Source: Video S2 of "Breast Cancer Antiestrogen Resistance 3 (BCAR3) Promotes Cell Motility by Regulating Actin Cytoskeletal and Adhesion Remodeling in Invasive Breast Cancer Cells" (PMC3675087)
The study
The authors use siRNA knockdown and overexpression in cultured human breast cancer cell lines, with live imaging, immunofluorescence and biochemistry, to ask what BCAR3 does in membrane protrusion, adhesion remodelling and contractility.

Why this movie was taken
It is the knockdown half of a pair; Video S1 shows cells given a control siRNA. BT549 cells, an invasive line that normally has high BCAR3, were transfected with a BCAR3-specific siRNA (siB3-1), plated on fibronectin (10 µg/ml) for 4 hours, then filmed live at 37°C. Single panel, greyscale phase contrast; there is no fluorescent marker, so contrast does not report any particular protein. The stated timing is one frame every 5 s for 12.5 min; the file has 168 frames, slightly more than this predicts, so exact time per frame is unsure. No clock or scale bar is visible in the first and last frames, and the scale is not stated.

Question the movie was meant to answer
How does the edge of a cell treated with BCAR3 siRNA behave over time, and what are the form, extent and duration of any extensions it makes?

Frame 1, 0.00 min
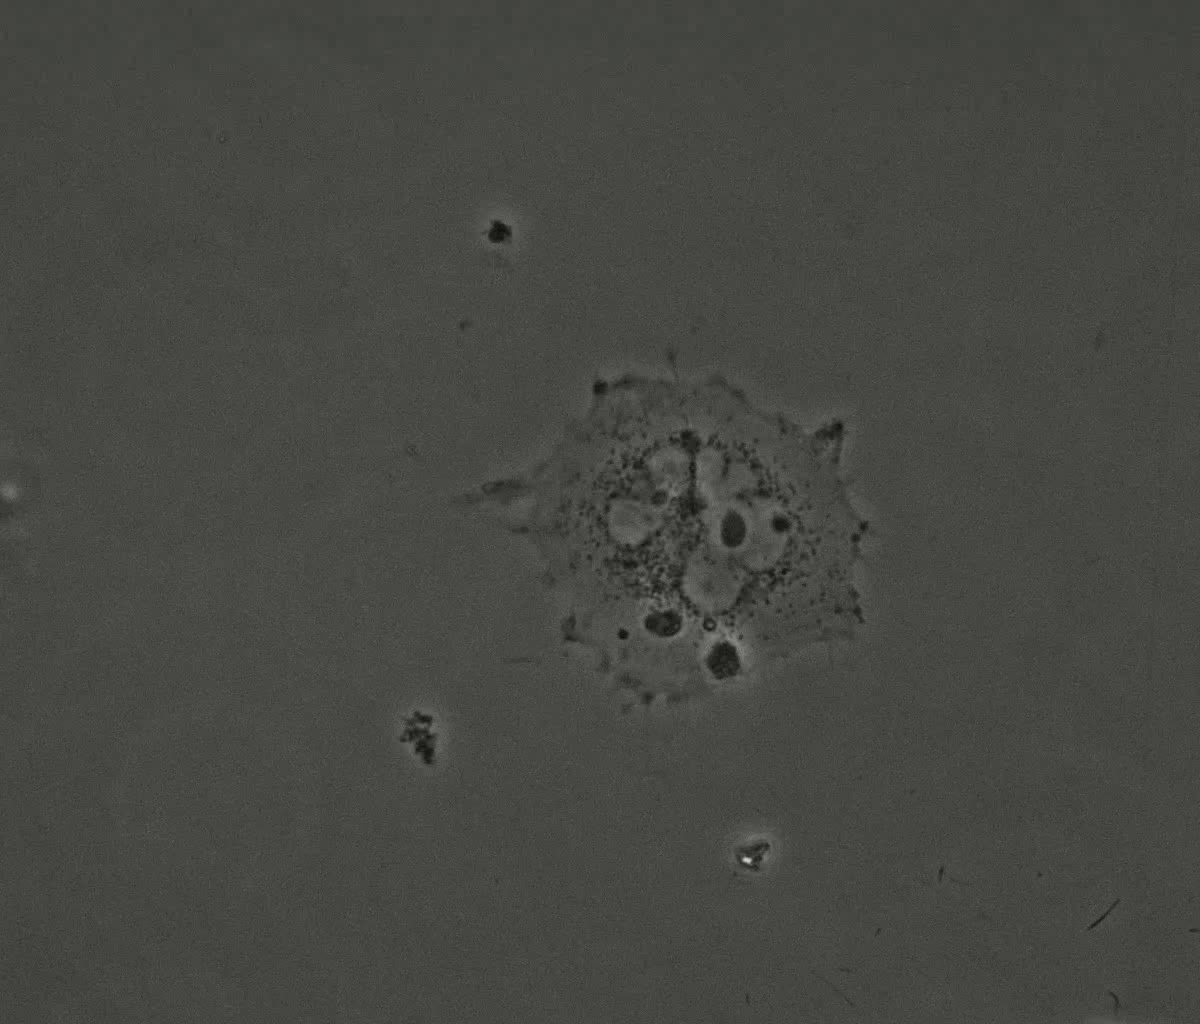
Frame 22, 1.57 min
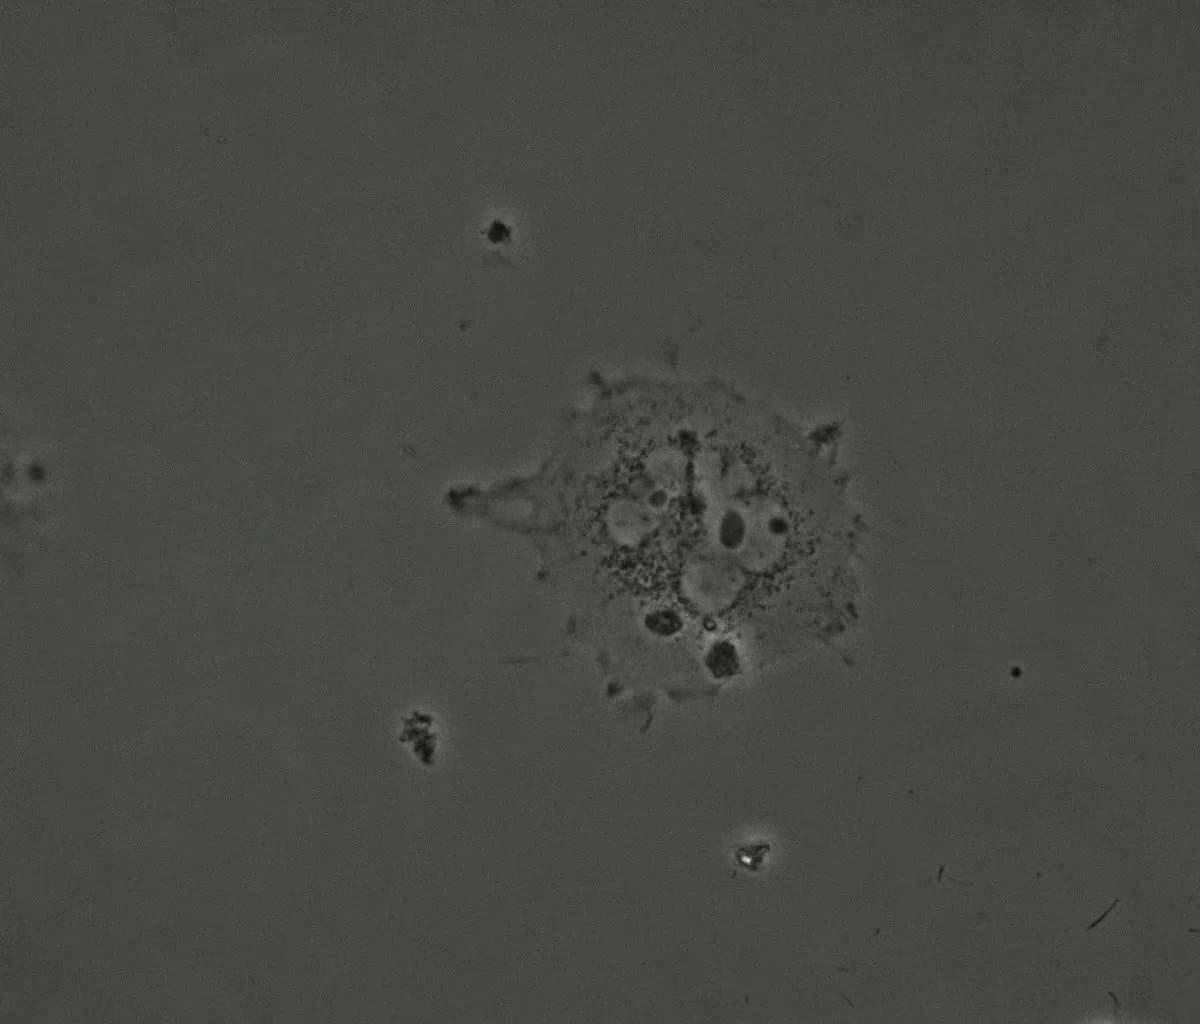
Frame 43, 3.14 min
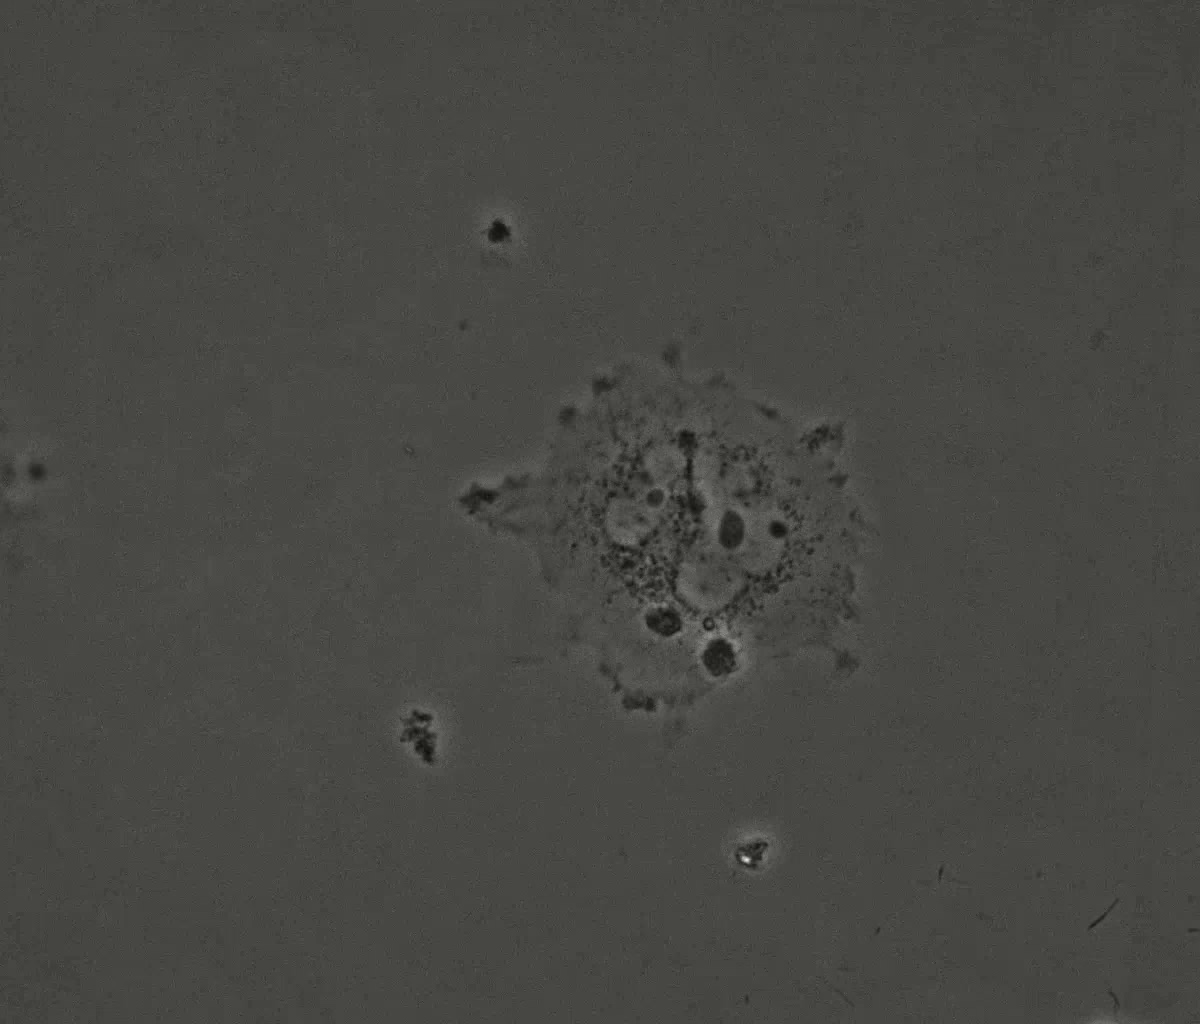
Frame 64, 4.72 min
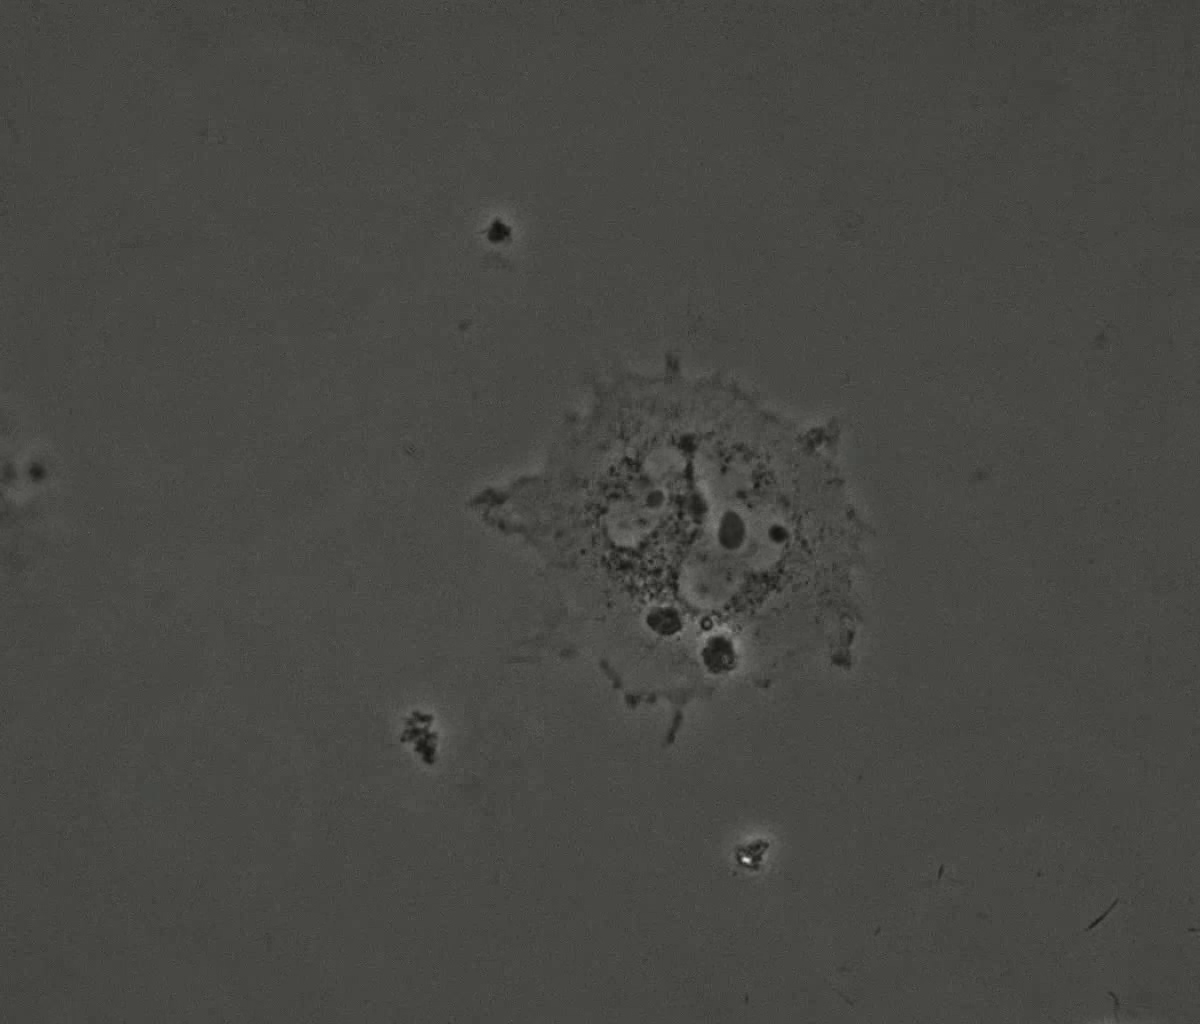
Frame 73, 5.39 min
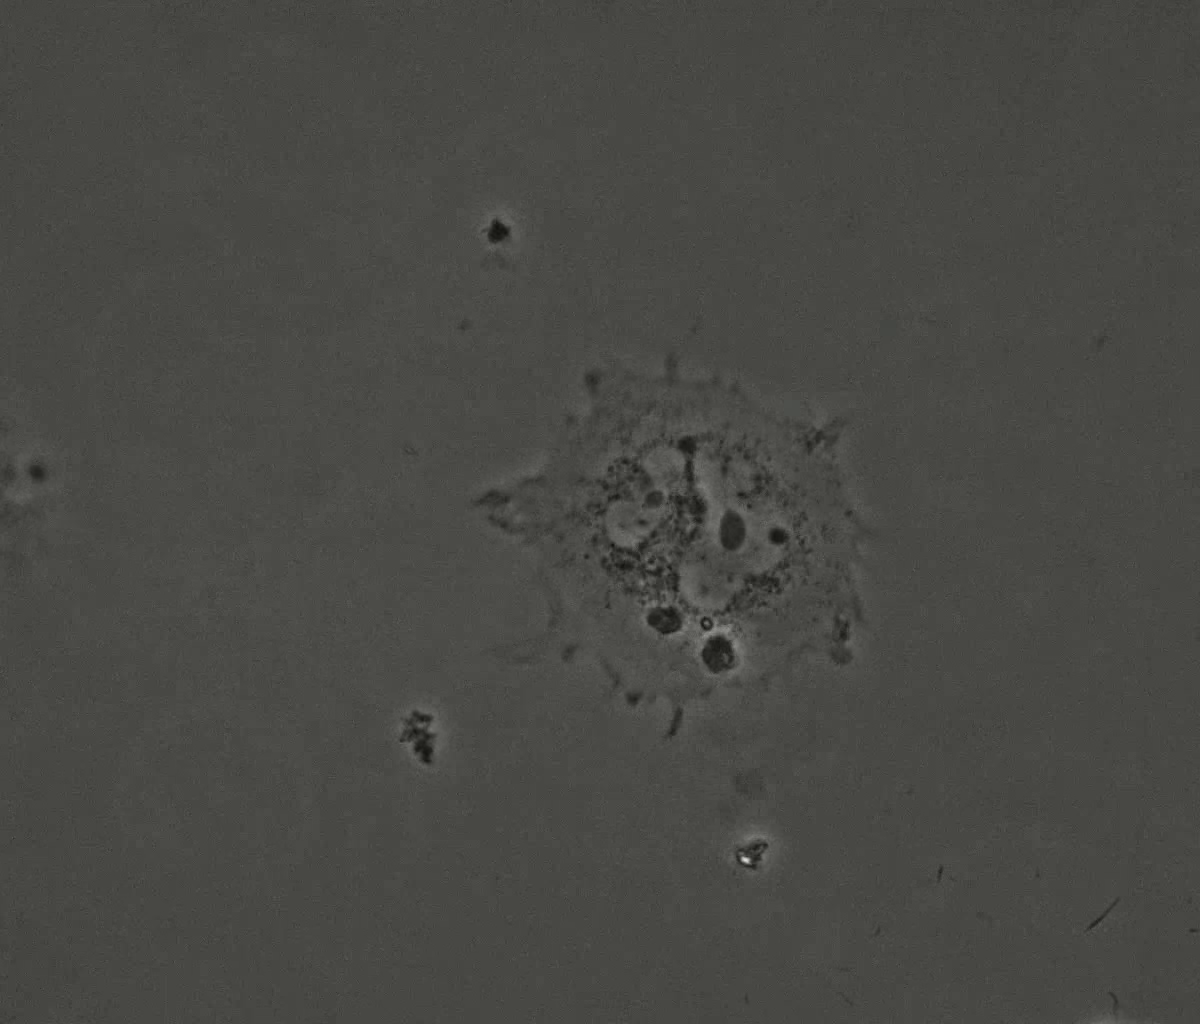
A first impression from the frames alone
Central contents converge on one another while the cell edge stays held. Seen: the knob capping the dark bar between the upper pale compartments moves toward the lower margin, while the larger dark rounded body near the lower margin moves the other way, toward the centre. Each shift is by eye a few percent of the cell's width, and nearby debris moves much less. The knob's shift is already under way by about 4.7 min, before the focus change at about 8.5-8.9 min, so refocusing cannot be its only cause. Known: myosin-driven centripetal flow can carry organelles and surface cargo inward. Inference: the cell interior is slowly compacting in one axis although the arcs of the margin barely move, so contractility may be acting inside rather than pulling the edge in. The study asks about contractility, but the background does not mention internal movement. My earlier notes called the centre static and missed this.

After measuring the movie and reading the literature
A few dark bodies drift inward in one cell
In one BCAR3-depleted cell, four dark bodies around the nucleus creep toward its middle over about 12 minutes, but I find no clear squeezing of the material between them, and one dark body on the single control cell moves inward too.

What cannot be settled: there is one knockdown cell and one control cell, unlabelled, with no inhibitor. Whether the bodies are inside or on top of the cell, and what moves them, is untested.

The first reader saw a dark knob and a dark lower body near the nucleus move toward one another, and proposed interior compaction by contractility. The movement is real. After registration on stationary debris, 4 of 5 tracked bodies moved inward by about 7 to 20 px; the fifth, a small ring, moved sideways. Knob and large lower body closed from 223 to 200 px. About 60% of this preceded the focus change, and the rate did not jump during it. Keyframe flicker every 14 frames does not explain smooth tracks.

Compaction is less well founded. With all bodies included, dense tracking before the focus change does show shortening along the vertical axis (-0.025, interval -0.040 to -0.005), but divergence includes zero. With the five bodies masked, vertical strain is +0.012 (-0.003 to +0.032): no compaction is seen between them, although the method recovers an ideal 5% squeeze. The mask was chosen after seeing the tracks and removes the poles, so local compression there remains possible. Indeed, the knob approached both the bar middle and the lower compartment by about 10 px, which looks like local nuclear or perinuclear rearrangement. Contraction after refocusing cannot be separated from the new focal plane.

The control gives no support to a knockdown effect. One of two dark objects followed there moved inward by about 32 px; the other, near the margin, did not. Its interior contracted at least as much (-0.032, frames 1-64) while focus drifted. Magnification may differ, so speeds cannot be compared.

My best account, at 55%, is ordinary centripetal carriage of discrete bodies plus small local rearrangement; nuclear deformation as the main cause is a serious rival at 30%. Objects on cell surfaces are known to travel toward the nucleus, and actomyosin is known to deform cancer-cell nuclei. Neither mechanism was tested here.

The source paper uses these movies for outlines and protrusion timing, and infers contractility from RhoA-GTP, phospho-myosin and fixed-cell adhesions. It does not report internal movement. What is left as new is a small description of two cells, of a familiar kind. Z-stacks with nuclear and membrane labels in several control and knockdown cells, with and without Y-27632, would decide between the accounts.

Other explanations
(1) Deformation, tilt or rearrangement of a lobed nucleus or several nuclei as main cause, about 30%. For: knob shortens against the bar and lower compartment, right-hand body moves 16 px while the central one moves 2, about 2 degrees rotation with about 5 px residual. Against: the two lower bodies lie outside the pale compartments; several compartment distances are nearly unchanged at the end. Needs a nuclear label; not testable here.
(2) Bulk interior compaction by RhoA/ROCK after BCAR3 loss, about 10%. For: raised RhoA-GTP (n=2) and pMLC (n=5) in the paper; unmasked vertical strain -0.025. Against: lost when all bodies are masked; unmasked divergence includes zero; control interior contracts at least as much, though with focus drift. Needs ROCK inhibitor and more cells; not testable.
(3) Drift, focus or compression, about 5%. Keyframe jumps recur every 14 frames. Against: smooth tracks, stable debris, most movement before refocusing.

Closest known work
Nearest: PMC5299216 (passages opened). Same: objects on a cell surface carried toward the nucleus; its introduction cites this as established. Differs: beads placed at the lamellipodial edge of 3T3 cells, drugs used, and actin polymerization rather than myosin II found to be the main driver. Left as new: only that it may be seen in one BCAR3-siRNA and one control BT549 cell.
PMC5527285 (passages opened). Same: actomyosin deforms cancer-cell nuclei, reduced by Y-27632. Differs: labelled nuclei, myosin phosphatase loss.
PMC12849310 (abstract opening only): in detached Dictyostelium cells surface particles did not follow cortical flow, a caution.
PMC3675087 (source, opened): no internal motion reported.

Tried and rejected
First tracking used templates about 20 px too low because of the label bar; redone in a check. Automatic cell outline failed, so no area is given. Whole-set affine fit (vertical -0.089, frames 1-168; -0.063, frames 1-106; nuclear landmarks only -0.051) went against my reading, but has 12 or fewer landmarks, mostly the moving ones, and 4-5 px residual. Patch-wise confidence intervals in a check were too narrow because patches overlap; replaced by block bootstrap in a check, which removed significance from the apparent vertical expansion. Control dense tracking to frame 168 was uninformative (26 points, interval spans zero). One search found no report of such movement after BCAR3 loss.

